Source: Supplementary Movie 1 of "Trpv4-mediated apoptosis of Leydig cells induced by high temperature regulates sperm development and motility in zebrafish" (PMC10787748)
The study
The authors keep adult male zebrafish at their normal temperature or in warmer water (34 °C), and examine the testis, the sperm and the offspring. They compare wild-type fish with a mutant lacking Trpv4, a temperature-sensitive ion channel.

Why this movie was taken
It is one of four short representative movies, one for each combination of genotype and temperature. This one shows sperm from Trpv4 +/+ (wild-type) males at 29 °C. Testes were diluted in fetal bovine serum and the sperm were activated with an equal volume of breeding water just before recording. Phase-contrast images were taken with a ×10 objective on an SI8000 cell motion system, for 3 s at 300 frames per second. The colours are a computed motion heat map, not a fluorescent marker: red is high motility, light blue is low motility; the paper does not explain the purple. Single panel; no clock, labels or scale bar in the frames, and the playback speed is not stated.

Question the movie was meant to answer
How much do sperm from wild-type males at 29 °C move, as a reference for the other genotype and temperature combinations?

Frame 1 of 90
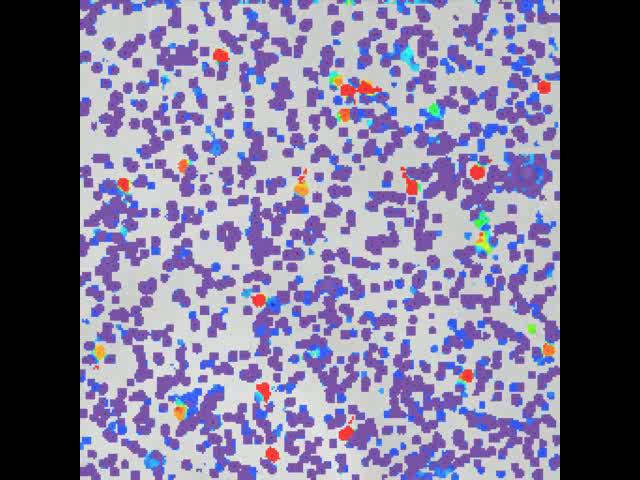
The system is a suspension of wild-type zebrafish testis cells: sperm, probably mixed with immature germ cells and somatic cells, since whole testes were diluted. A zebrafish sperm has a small head and one flagellum, bent by axonemal dynein motors burning ATP. In other work, these sperm stay quiescent at the osmolality of seminal fluid; the osmotic drop at spawning starts a brief swim toward the egg's micropyle, probably through changed ion fluxes and intracellular Ca²⁺. The swim is fast for 10 to 20 s, and most sperm have stopped by 60 to 90 s (PMC8229466). Here serum probably keeps them near quiescence and breeding water supplies the trigger. Trpv4, a Ca²⁺-permeable channel sensitive to warmth and, in other cells, to hypotonic swelling, could plausibly affect sperm formation or activation. This sample sets the reference level with the channel intact at 29 °C.

Activity is already uneven. Roughly twenty scattered cells or small groups score at or near the high-motility end, a few with thin extensions that may reflect a beating tail or recent path. They stand among hundreds of objects in low-motion or unexplained map categories, which could be unactivated, spent or damaged sperm, or non-sperm cells. The large low-scoring mass near one edge is probably a cell aggregate or testis fragment. One frame cannot show whether active cells progress or beat in place.

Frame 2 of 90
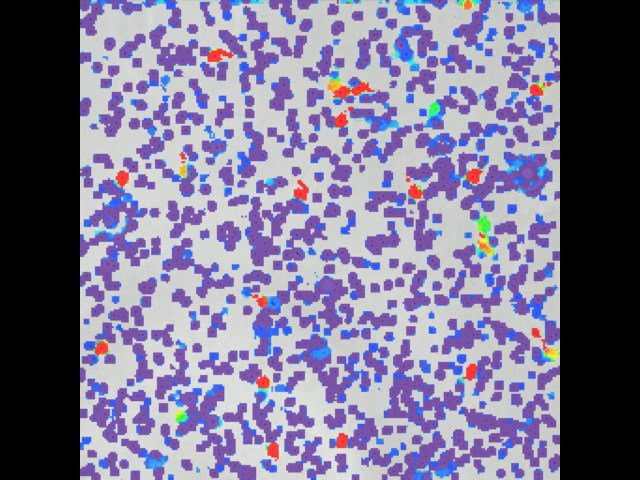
The active sperm are swimming, which settles the question left open in frame 1. Nearly all the high-scoring cells have shifted by about a mapped cell width or less, typically close to half, in different directions, while most neighbours stayed in place. Bulk flow would carry neighbours together, so each active cell is propelling itself. Several now show a thin high-motion streak behind the advancing head, probably the beating flagellum, though recent path could contribute. Dynein-driven bends travelling from head to tail tip would push the cell head-first this way. The scattered headings suggest no shared guiding cue.

Some active cells shift less, including the pair below the large aggregate, which scores in the middle of the scale and moves by about a third of a cell width; they may be swimming slowly or beating against neighbours. The aggregate's margin scores higher while its centre stays low, perhaps from flagella beating at its edge. The still majority shared the same activating dilution, so cell readiness, damage or cell type may limit who swims, but two frames cannot tell which.

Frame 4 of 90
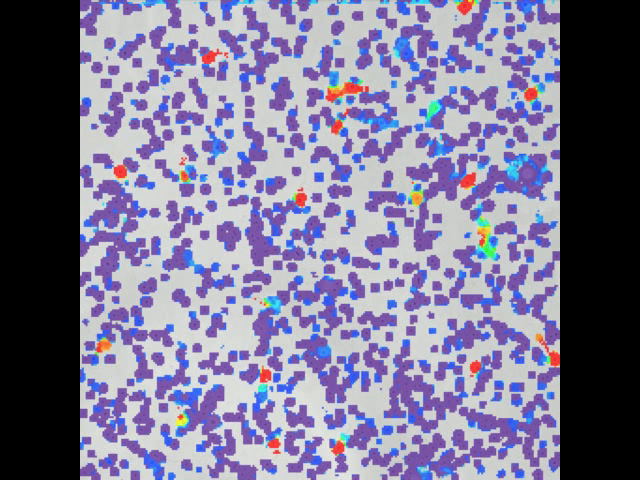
The free swimmers keep propelling themselves forward at a fairly even pace: about a dozen sperm advance by roughly half a mapped cell width each, on different headings, while their neighbours hold position. Several still trail a thin high-motion streak opposite their direction of travel, which strengthens the reading of a flagellum pushing the head from behind.

A second kind of active cell makes less progress. The pair below the large aggregate shifts by only about a fifth of a cell width while its scores change. Slow swimming, or a flagellum working against a load, would both look like this over one step. One sperm pressed against a larger low-scoring object near the middle loses most of its high score, while the motion signal there shifts onto that object. It may have stalled against it and be nudging it, or have paused in its beat; one step cannot separate these. Two other sperm drop slightly in score but still shift. No clear new swimmer appears among the still majority, so there is no sign of further activation over this short interval.

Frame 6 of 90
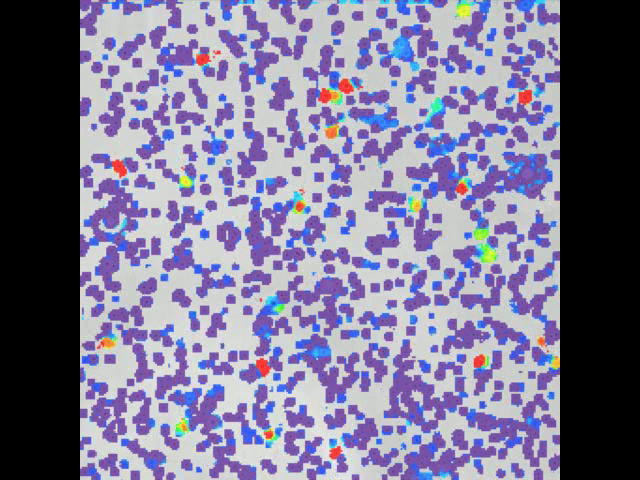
The sperm pressed against the larger object near the middle was probably not stalled: intermediate-scoring motion now sits on the object's far side, with a faint remnant on the near side. It has probably slid past or over the object, its flagellum still pushing.

The free swimmers keep advancing by roughly half a mapped cell width on scattered headings, and the merged pair near the top now resolves into two heads, each with its own drive. Several sperm drop to intermediate scores, yet travel about as far as those at the top of the scale. Their dynein-driven beat has therefore probably not weakened; the score may vary with beat phase and head wobble, so displacement is the safer guide to propulsion.

The pair below the large aggregate scores lower but advances by nearly half a cell width, both members together along the line that joins them. A shared shift like this is what swimming in file, or as one unit, would give, and it argues against cells trapped in place. Most of the population remains still, with no clear new swimmers.

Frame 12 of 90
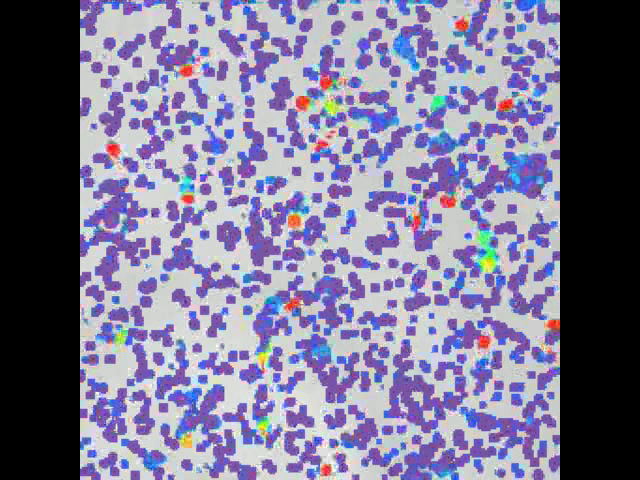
Each free sperm sustains its own propulsion along a nearly straight path: most advance one to two mapped cell widths while the crowd holds position. Steady swimming needs the flagellum to keep passing similar bends to left and right; raised Ca²⁺ makes the beat of zebrafish sperm asymmetric and their paths curved (PMC11178939). That balance is inferred here, since individual bends are not resolved.

The sperm beside the larger object has now cleared it on much the same heading, leaving the object behind and confirming that it slid past. The "pair" near the top was at least three active cells: two swim away quickly while a third lags. Over this longer interval, two of the sperm whose scores fell cover only about half the distance of the fastest, so score tracks propulsion, loosely, better than I suggested at frame 6.

The pair below the aggregate moves on by about two-thirds of a cell width, roughly half the usual distance, with the spacing between its members unchanged. It is swimming slowly as one unit, perhaps with a joined or dragged partner. There is still no clear recruitment from the quiet majority.

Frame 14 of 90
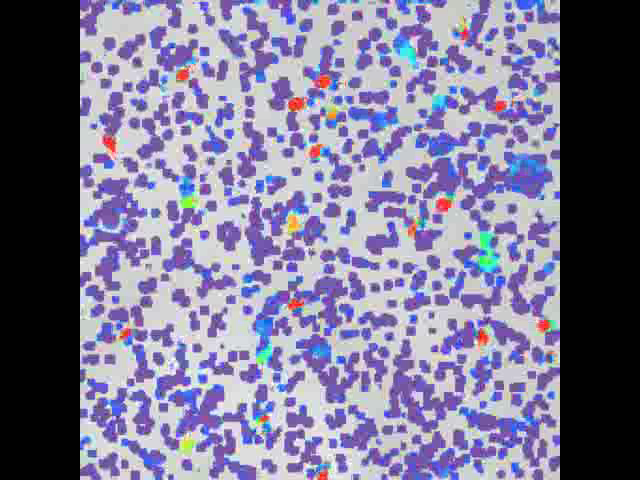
The free sperm keep driving themselves forward, and their power output fluctuates from cell to cell. Most advance by about half a mapped cell width, still on separate headings. The third cell of the group near the top, which I described as lagging, now moves about as far as its faster neighbours while its score rises, so its slowness was not fixed. Two other sperm climb from intermediate to top scores and move a similar distance, whereas several whose scores fall cover roughly half as much. This supports the loose link between score and propulsion. Beat phase, head wobble or brief contact with neighbours could explain such quick swings better than running out of ATP. All the cells hold and then step together, probably a repeated playback image rather than coordinated beating.

The pair below the aggregate loses score and makes no measurable progress over this step, so its slow advance is uneven, as the loose score-propulsion link would predict. One sperm swims further in from the edge, an arrival rather than a new activation; the quiet majority stays still.

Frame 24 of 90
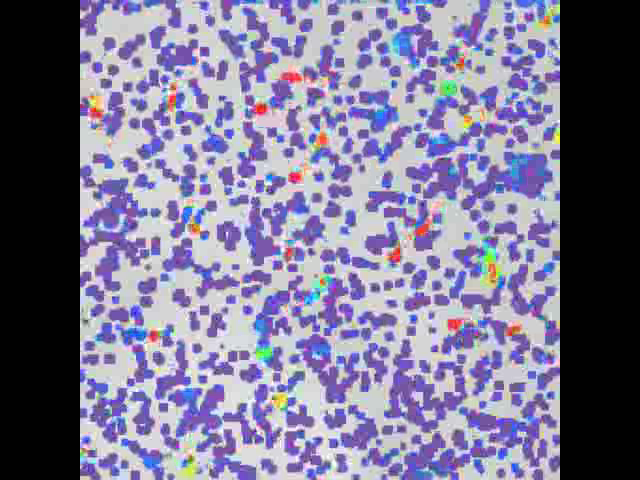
The free sperm are in sustained, fairly uniform propulsion: most advance about two and a half mapped cell widths along nearly straight paths. If the 90 frames cover the full 3 s recording, this is about a third of a second, too short to expect much fading, since zebrafish sperm in other work swim fast for 10 to 20 s and mostly stop by 60 to 90 s (PMC8229466). One cell near the left side dips to an intermediate score and recovers while still advancing, so a brief drop need not mean the flagellum has stalled. A sperm in the upper right, scoring intermediate for most of the interval with one short rise, covers only about half the usual distance, keeping the loose score-propulsion link.

The pair below the aggregate travels a little over a cell width as its scores rise. Both members move equally and keep their spacing, so neither is pulling away from the other; the whole unit is advancing at about half the free pace. A sperm entering from the left edge meets another coming the opposite way, and their signals merge. Other newcomers also arrive at the edges, while the quiet majority stays still.

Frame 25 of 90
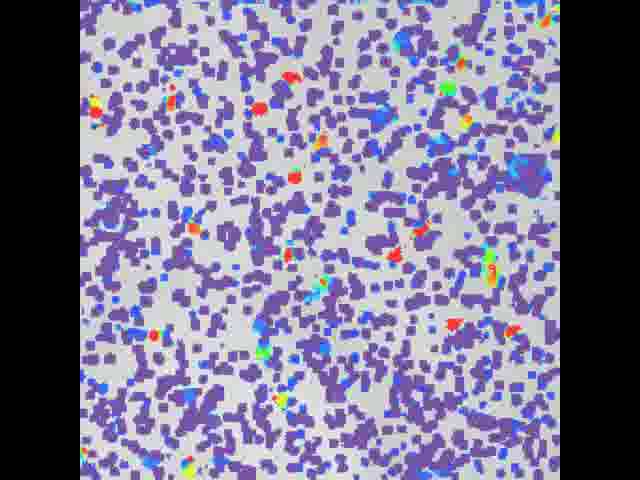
The sperm show no measurable progress over this step. The free swimmers, the pair below the aggregate and the two cells that met near the left edge all keep essentially the same positions, with broadly similar high or intermediate scores. Because swimmers on different headings hold together, this is probably another repeated playback moment, not a pause in dynein-driven beating.

The long, faint streaks behind several swimmers vanish while their heads stay put and the image sharpens, so those were leftovers from image compression. Short high-motion tapers remain behind some heads, opposite their travel, and so belong to the motion map itself, as in frame 1. They could report a beating flagellum or the head's recent path. The heads' independent displacement remains the firm evidence of self-propulsion, and a flagellum pushing from behind the known mechanism. Small low-score changes among the quiet cells accompany the same sharpening, so they are not evidence of new activation.

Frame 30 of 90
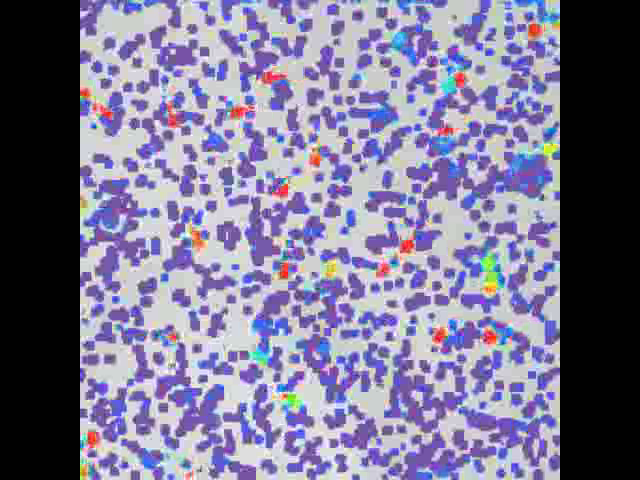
The free sperm resume visible progress after the held image, and contact between two of them did not stop either. The two that met near the left edge have separated, one heading out of view and the other further inward. They probably slid past each other at slightly different depths, or brushed without their flagella tangling. Most other swimmers cover one to two mapped cell widths along their existing headings, so propulsion remains steady.

In the upper right, one sperm rises to the top score and moves as far as the fastest cells, while a nearby intermediate-scoring cell barely shifts and drops lower even as a swimmer draws alongside it. The passing cell therefore does not carry it along.

Below the aggregate, both members of the pair advance by about three-quarters of a cell width, again in file and equally spaced. The leading member's score dips, peaks and falls again while the pace holds, so changing beat phase or head wobble explains the swings better than one cell working loose. The quiet majority still shows no recruitment.

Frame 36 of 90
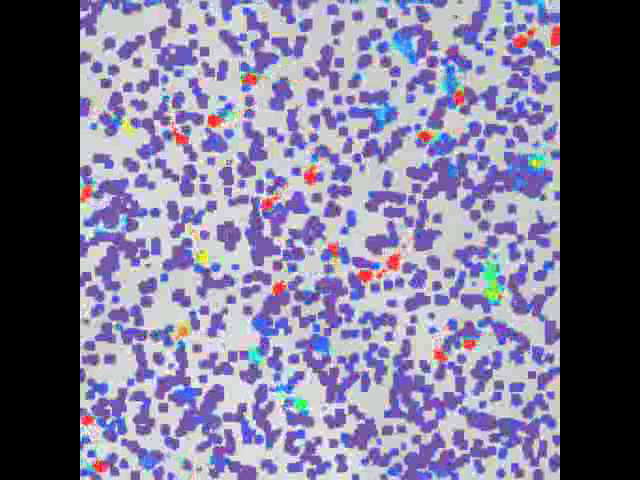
The free sperm keep up their steady drive, with most advancing about one and a half mapped cell widths along their established headings. A central swimmer drops briefly to an intermediate score and recovers while still advancing, and two near the left side lose score yet cover the usual distance. Momentary score still says little about a single cell's thrust.

At the right edge, a sperm swims onto the margin of the large aggregate. It keeps advancing while its high score breaks up, and the aggregate's nearby edge briefly scores higher. It is probably sliding over or nudging attached cells, so a visitor can raise the margin's signal without the aggregate's own flagella beating harder.

Below it, both members of the pair move on by about two-thirds of a cell width in the same direction while losing score, less than half the free pace. A unit that advances this regularly is swimming under its own drive, slowly. In the lower part, an intermediate-scoring sperm that had swum at full pace early in the movie now covers only about one cell width and loses score, so it may be slowing. The quiet majority remains still.

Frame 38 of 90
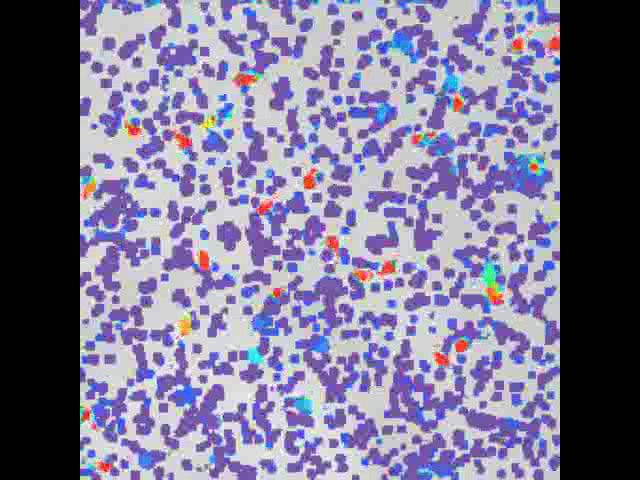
The sperm that reached the large aggregate is still driving itself: it moves roughly half a mapped cell width further onto the mass, and its broken-up signal becomes compact and high-scoring again. This strengthens the idea that it is sliding over attached cells and was not caught at the margin.

The free swimmers make one comparable step on scattered headings. Two on the left climb from intermediate to top scores, while another nearby falls but still advances, fitting brief swings in beat or head wobble more than failing propulsion. Of two sperm travelling one behind the other near the middle, the follower closes the gap, so their speeds differ even along a shared direction.

The leading member of the pair below the aggregate regains a high score while the pair shifts by up to a third of a cell width, so its slow advance goes on. The slowing sperm in the lower part drops toward the low end and moves less than the free swimmers. It may be losing its beat or catching on something, but one step cannot show which. The quiet majority stays still.

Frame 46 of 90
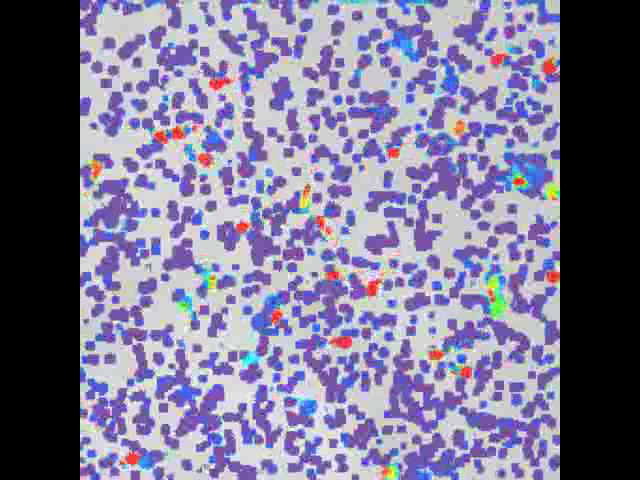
One apparently quiet cell becomes a swimmer, the first clear exception to the lack of recruitment. Near the centre of the lower half, a low-scoring object reaches the top score almost in place, then advances about one and a half mapped cell widths. A late activation or a stalled sperm breaking free could explain this; a swimmer emerging from another depth is also possible. The reverse also happens: the slowing sperm in the lower part stays near the low end and almost stops, the first clear loss of swimming here, through a failing beat or a snag.

Crowding interrupts the score more than the propulsion. The sperm on the large aggregate dips low, recovers and keeps advancing across it, and another does the same along a low-scoring clump left of centre. In the lower right, two sperm swim past each other and separate on opposite headings.

Of the two travelling in file near the middle, the leader curves away while the follower keeps straight, so the gap reopens. A more asymmetric beat, or contact, could turn the leader. The pair below the aggregate advances nearly a cell width, still slowly and together. Swimmers entering at the edges are arrivals, and nearly all the quiet majority stays still.

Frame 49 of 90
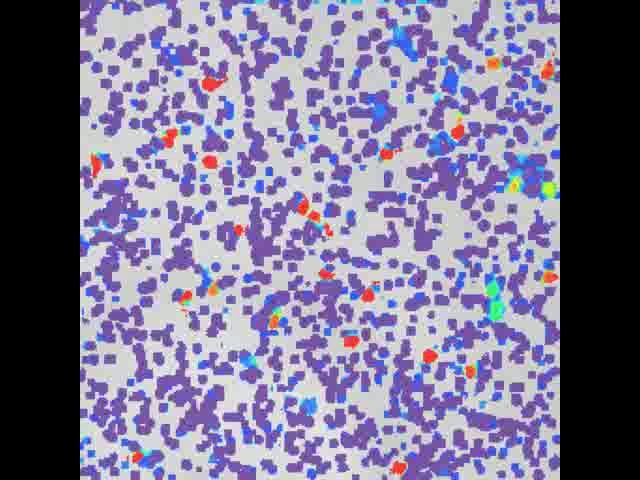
The free sperm make one more short stroke of self-propulsion, mostly about half a mapped cell width along their established headings. The recruit near the centre of the lower half keeps its top score and moves on by a similar distance. It is therefore swimming steadily and did not just twitch, though late activation, release from a snag and arrival from another depth all remain possible.

Two active cells side by side in the upper left now give one merged signal midway between their former positions, probably because they are meeting. Near the middle, two sperm close on each other; a third high-motion patch in line behind one of them stays where that cell has just been, so it is probably a trace of its path, not another sperm. No change of course is visible yet, so passing and collision cannot be told apart.

Left of centre, a swimmer climbs from a middling to a top score as it advances, while the one crossing the large aggregate loses score but still progresses. The pair below the aggregate loses score yet moves almost as far as the free swimmers over this step, so its low score here does not mean it is held. The sperm that stopped in the lower part stays nearly still at a low score, and the quiet majority shows no clear new swimmer.

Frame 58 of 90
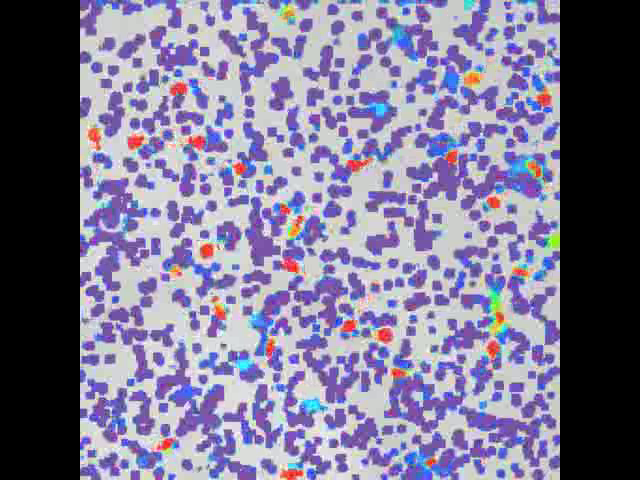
Meetings between sperm barely interrupt propulsion here, and the encounters left open in the last note end in separation. In the upper left, the merged signal splits into two sperm moving apart on opposite headings, each keeping a top score. Near the middle, the two sperm blend and then resolve into two cells on diverging headings, while the trace behind one fades. Each course is close to what one of them held before, so passing fits best, though identities are lost during the overlap.

The sperm crossing the large aggregate emerges on the far side and returns to a top score, which strongly supports sliding over or under attached cells rather than entrapment. A second sperm is now crossing the mass. The recruit swims on through a brief dip, and the sperm along the clump left of centre does the same, so their flagella probably kept beating.

The slow pair advances about another cell width, and its leading end scores higher just as a swimmer approaches it head-on; that cell could be stirring or overlapping it. The sperm that stopped in the lower part is still nearly in place. Edge arrivals aside, the quiet majority stays still.

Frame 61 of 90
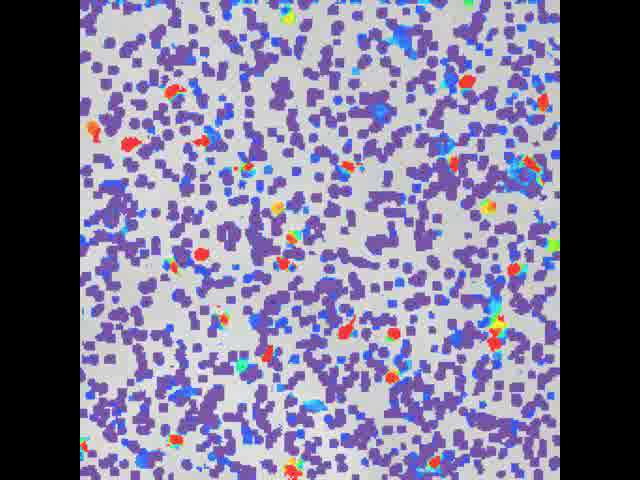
The free sperm add one more short step of self-propulsion, most moving about half a mapped cell width on unchanged headings, and recent encounters have not stopped them. The two that separated in the upper left keep moving apart at top scores. Near the middle, the diverging pair also separates further: the upper cell drops to an intermediate score, while the lower moves nearly a full width.

One sperm in the lower centre has a tapered high-motion tail directly opposite its travel that survives as the image sharpens and fainter traces vanish, like the shorter tapers on several other cells. It could report a beating flagellum, or motion integrated along its recent path.

Below the aggregate, the swimmer approaching the slow pair reaches its leading end and their signals touch, while the trailing member loses score. The two are on nearly opposite headings, so passing or blocking are both possible. Apart from an arrival at the left edge, the quiet majority shows no clear new swimmer.

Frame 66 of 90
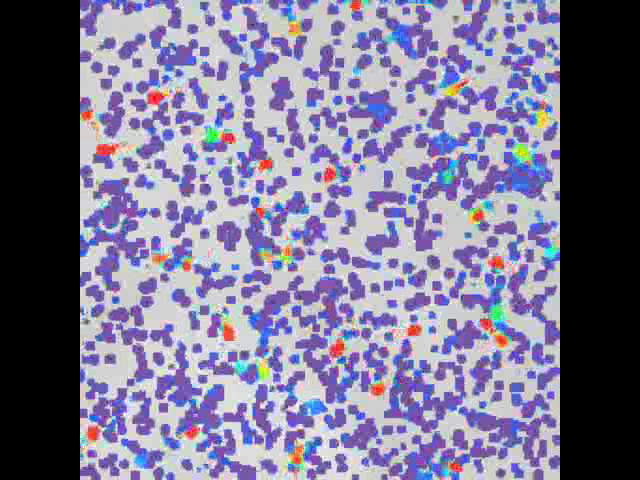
The free sperm keep swimming past obstacles and each other, most advancing about one to one and a half mapped cell widths on steady headings. In the upper left, one sperm loses its high score while crossing a low-scoring object, then regains it on the far side. The object keeps an intermediate score, probably from being nudged or brushed by the flagellum.

Below the aggregate, the visitor and the slow pair pass each other. The visitor continues up and away past one side, while the pair's leading member keeps its downward course ahead of its partner. The head-on encounter neither stops the pair nor pulls it apart.

A sperm within a clump left of the large aggregate falls from high to low score yet still advances about one cell width, a little less than the free swimmers. It is probably slipping beneath cells, with some drag.

The lower-centre sperm swims on while its long streak stays behind and fades. That streak is a trace of its path, so it cannot show the flagellum; a short taper at a head could still be either. The quiet majority stays still.

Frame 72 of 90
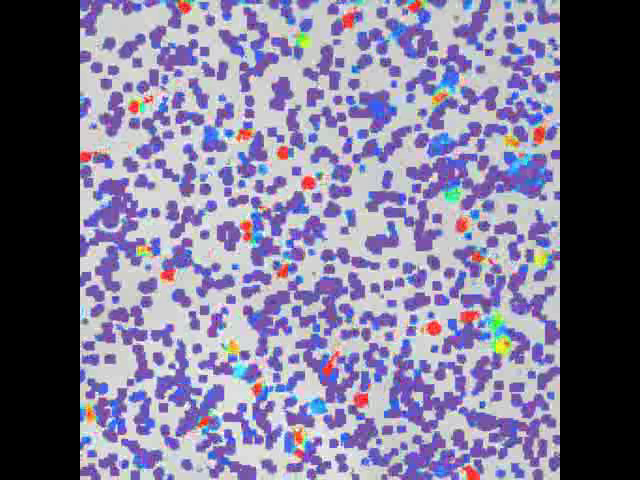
The free sperm keep up their propulsion, most covering one and a half to two mapped cell widths on established headings, and obstacles still do not hold them. The sperm that faded within the clump left of the large aggregate was slipping through: it emerges below at an intermediate score. Another climbs out from the aggregate's upper margin. In the upper left, the object that scored higher during a sperm's passage falls back to low as that sperm swims away, so its motion was probably passive nudging.

Below the aggregate, the visitor swims clear and the slow pair is again alone, its leading member losing score. Both members advance about half a cell width, a third of the usual distance and still equally spaced. The encounter may have slowed them a little, but their direction is unchanged and they remain together.

Left of centre, two sperm converge until their signals touch, with the outcome still open. The quiet majority stays still.

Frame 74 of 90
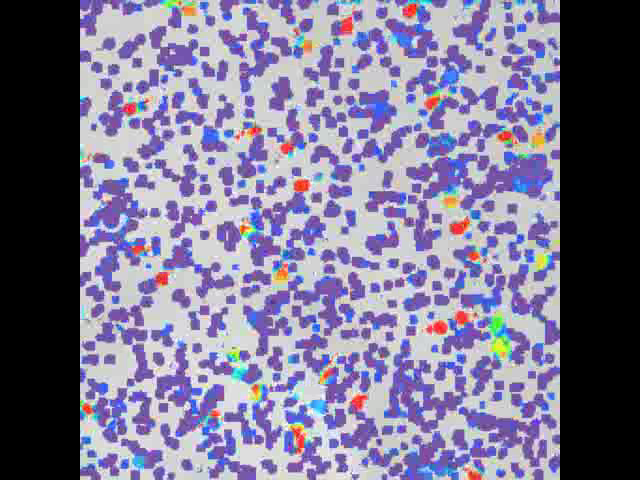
The free sperm take one more short step of self-propulsion, most moving about half a mapped cell width on their established headings, and clearing an obstacle again goes with a recovering score. The sperm that slipped through the clump left of the large aggregate rises from a middling toward a high score as it moves away below. The one that climbed out of the aggregate's upper margin reaches the top score, while the margin it left quiets. This supports the view that visitors had stirred those attached cells passively, and that overlap or drag lowered the swimmers' scores without stopping the flagellum.

Left of centre, the two converging sperm now give a single mixed signal of lower score, so overlap or mutual hindrance is possible. Two others in the lower right head straight toward each other, the gap between them shrinking by about a third. The slow pair and a middling-scoring cell near the right edge each shift by about a fifth to a third of a cell width; these middling scorers are slower swimmers, which fits the loose link between score and pace. The quiet majority stays still.

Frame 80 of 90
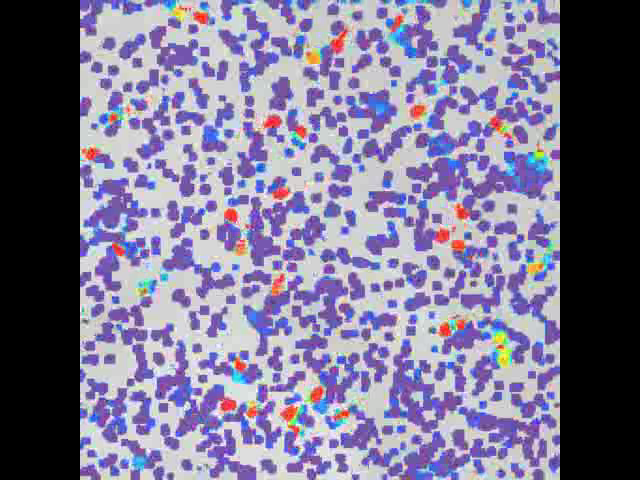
Close encounters again leave the sperms' drive intact. The two that had merged left of centre separate on nearly opposite headings and return to top scores, and the pair that met head-on in the lower right fuses into one signal, then resolves into two. Passing at slightly different depths fits best, since each would simply keep its heading, but identities are lost during the overlap, so a brief collision and rebound cannot be excluded.

Another sperm swims down onto the large aggregate: its own score falls as the margin's rises, supporting passive stirring plus overlap. The one that left that margin dips, then recovers while moving away.

On the left, a sperm drops from top to low score yet still advances about a cell width, so drag or a change of depth is as likely as a weakening flagellum. The slow pair moves on by about a cell width with no sign of being held, back to at least its earlier pace after the encounter. In the lower centre, several swimmers on different headings draw close together around the sperm that had stopped there; crossing by chance is the simplest reading. The quiet majority stays still.

